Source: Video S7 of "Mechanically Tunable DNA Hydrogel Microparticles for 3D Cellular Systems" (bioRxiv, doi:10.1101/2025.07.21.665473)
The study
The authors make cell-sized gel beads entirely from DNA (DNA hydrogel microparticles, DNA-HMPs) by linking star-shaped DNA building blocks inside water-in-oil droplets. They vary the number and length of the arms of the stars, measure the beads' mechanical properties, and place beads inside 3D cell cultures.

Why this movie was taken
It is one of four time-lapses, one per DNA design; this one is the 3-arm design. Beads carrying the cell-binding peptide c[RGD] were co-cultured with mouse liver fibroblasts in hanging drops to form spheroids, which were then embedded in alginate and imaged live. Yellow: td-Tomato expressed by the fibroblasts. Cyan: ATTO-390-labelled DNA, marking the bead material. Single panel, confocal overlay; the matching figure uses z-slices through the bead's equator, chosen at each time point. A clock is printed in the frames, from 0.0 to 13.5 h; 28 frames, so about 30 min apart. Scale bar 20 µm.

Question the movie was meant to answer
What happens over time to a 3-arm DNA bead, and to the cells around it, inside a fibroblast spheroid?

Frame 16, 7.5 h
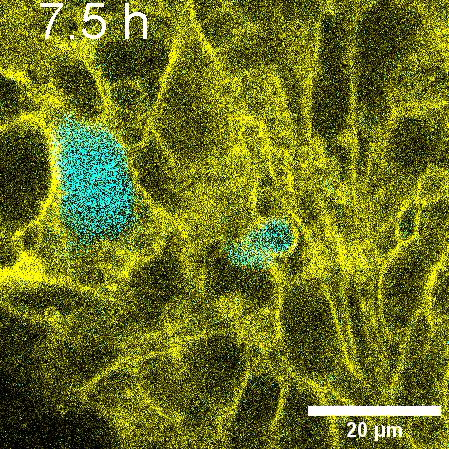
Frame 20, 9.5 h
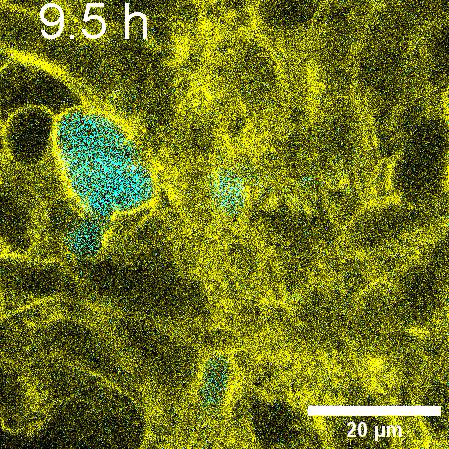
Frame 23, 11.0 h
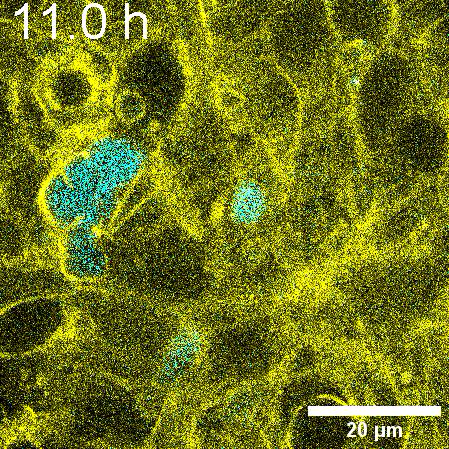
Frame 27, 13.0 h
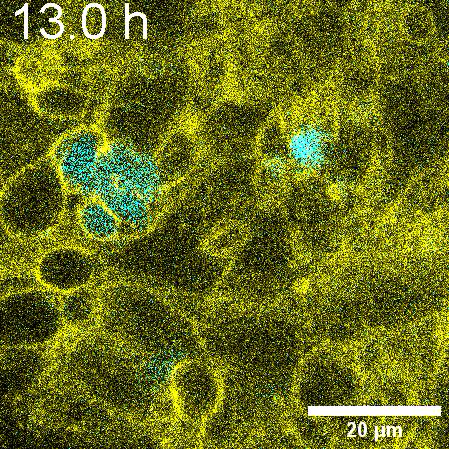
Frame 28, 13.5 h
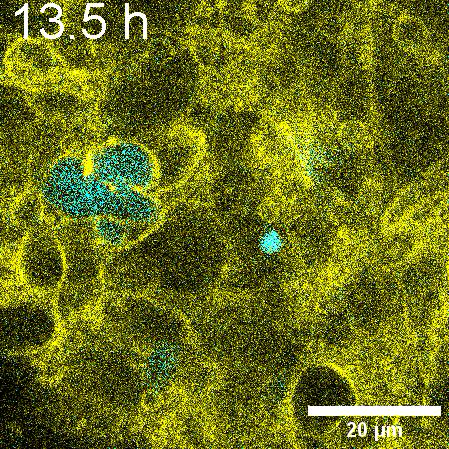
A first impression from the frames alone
Membrane signal inside the gel, including spots and a broken line apart from the outer border. Frames: at 12.5 h a bright td-Tomato focus sits well inside the bead profile. At 13.0 h small td-Tomato spots lie in the main mass, and at 13.5 h a thin broken line lies between lobes opposite a blunt wedge. Inference: these could be cross-sections of tubular protrusions running through the gel, membrane folds closing towards each other, or membrane fragments left in it. This differs from surface denting, because a cell process would have to displace or penetrate the DNA network. A fold grazing the slice, or scattered out-of-focus membrane, could look alike.

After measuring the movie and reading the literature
Cell membrane reaches deep into soft DNA bead
In the last three frames of one movie, cell membrane appears 3 to 4 µm inside the outline of one soft DNA gel bead; in one of the three it measurably runs in from the bead's edge, which makes a deep fold or wedge of a neighbouring cell the most likely cause, but not a proven one.

The first reader saw membrane signal inside the main 3-arm bead at 12.5-13.5 h. It is there, in one bead and 3 of 28 frames. In td-Tomato alone the gel is a dark region for most of the movie; in frames 26-28 a signal of 196-239 grey levels lies 3.2-3.8 µm inside the DNA outline. Deeper than 3 µm no earlier frame exceeds 171. Two other scores are less clean: frame 12 equals the event relative to its rim, because cell signal overlaps the bead there, and local contrast stands out only in frame 28.

The decisive test, continuity through neighbouring z-planes, cannot be run. In-plane continuity is split. At 12.5 h the "focus" is the rounded end of a line hooking in from the right border, joined at half its contrast, and none of 150 control paths is as bright. At 13.0 and 13.5 h the same test is negative. The Fig. 4B panel labelled 13.5 h is a different image from frame 28. It shows the wedge again, an isolated internal spot and a notch at the right border, spaced by eye as in frame 28. A deep cleft cut at different levels would give this; so would a finger-like process crossing the slice.

I favour the cleft (about 65%) because indentations and septa come first and a wedge visibly displaces DNA. The DNA signal is scarcely reduced at the internal membrane (84-98%), so it is thin, or lies partly above or below gel. Stray fragments are unlikely but not excluded in the last two frames. Source cell, force and mechanism are untested.

Repeats are few. Cell material plainly lies between gel pieces in at least two beads of the 6-arm flexible stack S5. The 6-arm movie has faint arcs that never reach rim brightness deep inside, and the 6-arm flexible time-lapse has none. The 4-arm movie is too coarse, and the 3-arm stack gave no clear second case.

The paper calls the 3-arm change "complex remodeling" and prints this bead in Fig. 4B without remark. It reports invasion only for 6-arm flexible beads, attributed to stiffness and porosity. The published version adds nothing on this point in the section read. Phagocytes indent soft particles and cancer cells push protrusions through plastic gels. What remains new is small: membrane several micrometres inside one soft viscous 3-arm DNA bead, a hint that its invasion may not need a stiff porous gel. The recorded z-stack (1 µm steps) would decide.

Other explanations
(a) Narrow finger-like process entering the gel: about 18%. For: rounded tip at 12.5 h; isolated spot in frame 27 and in the Fig. 4B panel, as a cut tube would give; invasion stated for S5. Against: line-like in frame 26, DNA scarcely displaced, nothing shown passing through.
(b) Membrane above or below gel caught in the optical section (slice grazing a fold): about 13%, overlapping the best explanation. For: DNA stays 84-98%; interior red rises in frames 26-28. Against: sharp, brighter than the rim in frame 26.
(c) Detached membrane fragment or vesicle in the gel: about 3%. For: no connection in frames 27-28. Against: connected at 12.5 h.
(d) Noise, bleed-through or scatter: about 1%. Against: gel dark in red for hours; deep absolute signal above all 25 earlier frames.

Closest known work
Nearest: PMC13327248 (published version, opened; section 2.4 read, its supplement not available): same movie and "complex remodeling"; free beads stay undeformed (Fig. S37); tractions only for small deformations; no membrane inside 3-arm beads in what I read. With the preprint's Video S5 caption (invasion of 6-arm flexible beads), what is left as new is only membrane 3-4 µm inside one 3-arm bead.
PMC8585483 (opened, passages): macrophage actin "teeth" indent soft gel particles, about 0.4 µm maximum constriction; same kind, but macrophages and shallower.
PMC6175826 (opened, passages): cancer cells push invadopodia of 10-20 µm into plastic nanoporous gel without proteases; same principle, but bulk gel and cancer cells.
PMC6329783 (opened, passages): ultrasoft gel sensors in fibroblast spheroids; no entry into gel in passages read.
PMC11638066 (opened, passages): DNA microbeads in organoids; no invasion in passages read.
PMC5290143 (abstract only): polyacrylamide pressure beads in spheroids.

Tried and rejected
- Path-to-border test: positive in frame 26 (0 of 150 controls), negative in frames 27 and 28. In frame 28 the line seen by eye is therefore not established as continuous.
- Rim ratio and local contrast score: neither separates the event alone; frame 12 inspected and judged overlap.
- Unconstrained least-cost paths in frames 27-28 leave by the nearest border and do not identify a source cell.
- Random deep points in frame 26 have a 95th-percentile connection equal to the hook (155), probably because some fall on it, so this null is not independent.
- z-continuity at 13 h cannot be run: no stack. The ranked S3 hits were bead-edge overlap or the scale bar. Fig. 4B gave one further image, compared by eye only.
- My earlier count of 2 of 5 repeats is lowered to 1: S10 fails at rim brightness.
- Noise and bleed-through rejected.

